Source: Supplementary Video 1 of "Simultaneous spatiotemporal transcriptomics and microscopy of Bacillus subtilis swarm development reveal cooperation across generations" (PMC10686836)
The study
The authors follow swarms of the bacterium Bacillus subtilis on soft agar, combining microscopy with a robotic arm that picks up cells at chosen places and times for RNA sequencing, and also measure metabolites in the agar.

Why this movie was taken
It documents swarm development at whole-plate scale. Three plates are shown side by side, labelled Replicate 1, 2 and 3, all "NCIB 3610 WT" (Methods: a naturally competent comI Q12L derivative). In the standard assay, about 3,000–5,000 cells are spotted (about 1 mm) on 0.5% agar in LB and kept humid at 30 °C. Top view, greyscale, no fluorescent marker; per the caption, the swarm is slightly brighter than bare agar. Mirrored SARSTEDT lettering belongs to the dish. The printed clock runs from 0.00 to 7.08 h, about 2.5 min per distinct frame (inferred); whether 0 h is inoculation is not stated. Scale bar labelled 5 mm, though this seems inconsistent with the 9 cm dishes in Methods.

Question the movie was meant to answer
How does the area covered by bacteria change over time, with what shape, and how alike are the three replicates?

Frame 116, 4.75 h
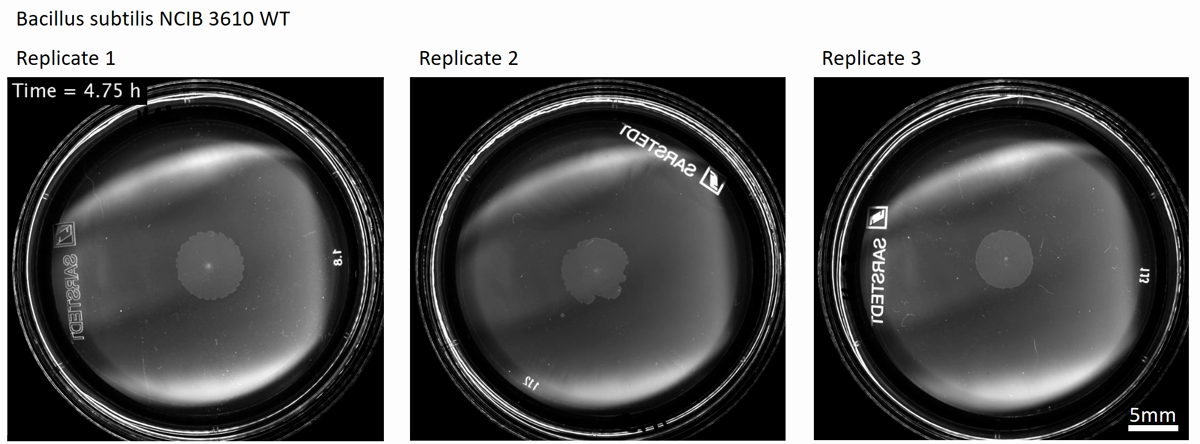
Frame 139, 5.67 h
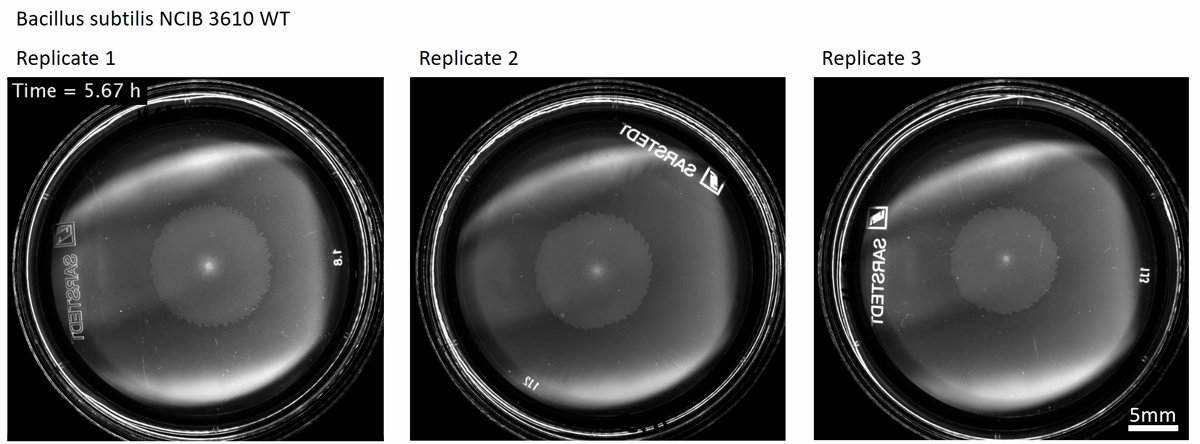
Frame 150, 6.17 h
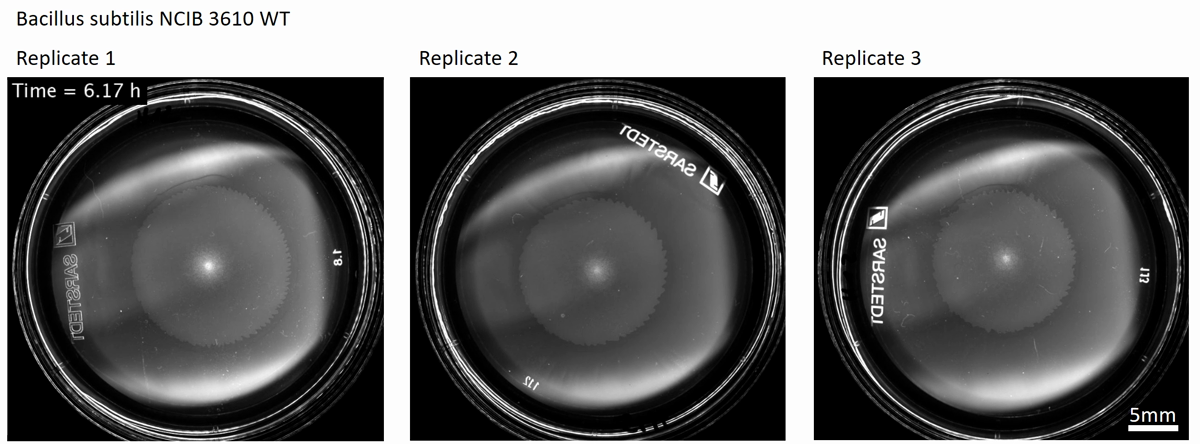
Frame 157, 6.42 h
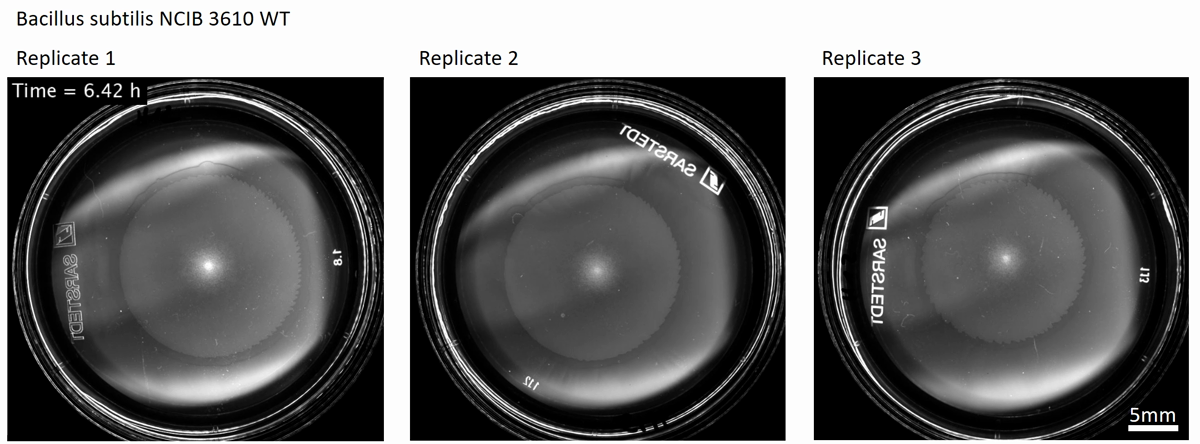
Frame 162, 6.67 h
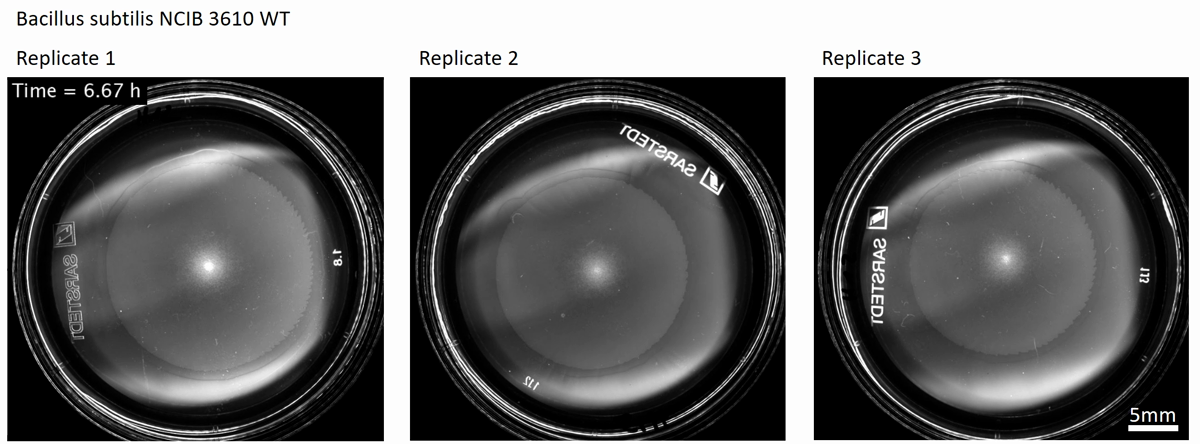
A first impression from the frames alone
Front turns into a handed saw blade: even scallops become teeth that all lean in one rotational sense. Seen: Replicate 1's edge is smooth at 3.83 h, evenly scalloped at 4.00-4.17 h with little obvious lean, and by about 5.1-5.7 h carries teeth leaning the same way round the circle. The other plates show the same sense at 5.67 h. A tilt, airflow or drying gradient would give opposite rotational senses on opposite sides, so it cannot explain this. Inference: the front first breaks up by an instability with no handedness, then a chiral bias skews each bump. Possible sources are the fixed rotation of flagella and counter-rotating bodies near a surface, or a circulating edge current in the thin film. Established knowledge: swimmers near surfaces curve with fixed handedness, but the background does not mention millimetre-scale teeth at a swarm rim. The two-step sequence (scallop, then lean) is the most unusual feature.

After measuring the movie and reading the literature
Swarm edge teeth all drift one way round
As Bacillus subtilis swarms spread on three of three plates, their edge breaks into millimetre-scale teeth that, once regular, lean and drift the same way round the circle, although the paper describes the swarm only as circular and uniform.

A swarm of flagellated bacteria spreads as a thin wet film whose rim can become uneven. Here the unevenness is handed. On three of three plates the rim becomes a saw blade whose teeth point anticlockwise on screen. The cause is untested: there are no cell tracks, tracers, mutants or second rig.

I traced the rim at 1440 angles and scored asymmetry as the skew of its slope. On Replicate 1 this rises from -0.04 at frame 93 to +2.56 at frame 129. From frame 122 to 158 it is positive in 72 of 72 sector-windows across the plates. Replicate 3 while nearly smooth scores about 0.1, so the measure does not invent a lean.

The teeth also travel. In frames 130-153 drift is anticlockwise in 47 of 48 sector-windows. On Replicate 1 the path lies 55-58° from radial, later 42° and 18°; mirror and random-roll controls score far lower. Dust and lettering do not rotate, while an imposed 1.5° turn is recovered.

This changes the first reader's account. On Replicates 1 and 3 the scallops already slide sideways while the skew is still small, so the evidence does not support a separate achiral step. Bumps are then a fraction of a pixel high, so a hidden lean cannot be excluded. Drift later weakens while the front accelerates and teeth multiply.

Some measurements go the other way. Over all windows, skew has the common sense in 129 of 144 sector-windows and drift in 109 of 120. Replicate 2's large early lobes spread both ways in places, and Replicate 3's early edge has no clear drift.

A tilt, draught or drying gradient would give opposite senses on opposite sides and is excluded. A shared swirl of air or handling is not. The likeliest source is flagellar handedness, through curved swimming or a rim current; this is inference. The true sense from above is unknown because the lettering is mirrored. The scale bar disagrees with the dish; by the dish, teeth are about 2 mm apart and drift peaks near 2-3 µm/s.

The paper describes circular symmetry and uniform expansion, and the four figures I viewed show no rim. The nearest paper I opened reports chiral growth in E. coli colonies; the closest lead, chiral flow in swarms, could not be opened. What is left as new is a handed, drifting saw-tooth front in B. subtilis, on three plates.

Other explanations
1. Tilt, airflow, drying or lighting gradient: would reverse rotational sense on opposite sides; not seen once teeth are regular (72/72 sector-windows). Under 3%.
2. Dish or camera rotation: static marks rotate 0.00° from f95 to f128. Under 1%.
3. A shared rotational cause from the rig (swirling air in the chamber, swirl left in the agar by handling): the same sense on every plate is possible if conditions are always the same; no test here excludes it. Against: R3 stays smooth and unskewed until about f120, and each tooth follows its own slanted path. About 10%.
4. Cell-wall growth twist or handed packing of cell chains instead of flagella: growth twist exists in B. subtilis (PMC8561393); the estimated µm/s drift suggests motility rather than growth, but this is inference. About 15%.
5. Symmetric scallops with a chance bias: three plates agree at the toothed stage; with three plates alone, chance agreement in sense would be 1 in 4, but agreement of sectors within each plate makes chance very unlikely. Under 2%.
6. For the drift-before-lean order only: lean present but below pixel resolution in early bumps. Not excluded.

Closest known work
Nearest opened: PMC8561393 (E. coli colony chirality), opened by keyword. Same: handed, logarithmic-spiral paths in a bacterial colony. Differs: sector boundaries inside growing colonies over 7 days. What is left as new: teeth at a B. subtilis swarm rim, drifting with one handedness within hours.
PMC3053958 (Wu, Hosu & Berg 2011, Microbubbles reveal chiral fluid flows in bacterial swarms): attempted, not in the open collection; known here only by title in reference lists. From memory, a one-way fluid stream along E. coli swarm edges: a lead, not a test. Whether it reports rim teeth was not checked.
PMC3306679 (Wu & Berg 2012): attempted, not open.
PMC4613199 (B. subtilis swarm film flow): opened by keyword. Same species and film; local vorticity of both signs, no one-way rim drift in passages read.
PMC5072692 (Paenibacillus): opened by keyword. Mentions chiral branching in P. dendritiformis; its own rotating colonies turn both ways.
PMC4616241 (B. subtilis tendrils, surface tension): opened by keyword. Tendrils by local breach of surface tension; no handedness in passages read.
PMC6881698 (swarm fluid transport): opened by keyword; flow spins in both senses.
PMC3248392 (Proteus mirabilis radial and spiral streams): abstract only; inward streams inside the colony, not the rim.

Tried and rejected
A first pass used wrong plate centres and was discarded; centres were refitted. A tangential-shift search with a fixed ±5° window hit its limits and aliased between teeth; it was replaced by a slope search over time windows with mirror and random-roll controls and by frame pairs limited to about half a tooth spacing. The first reader's two-step idea (achiral scallops, later lean) is not supported on R1 or R3, where drift is found before skew; it is untestable on R2. Late Fourier mode numbers (58-104) in a check were not used for tooth counts. Interior circulating flow was not looked for: images about 5 min apart without tracers cannot show it.

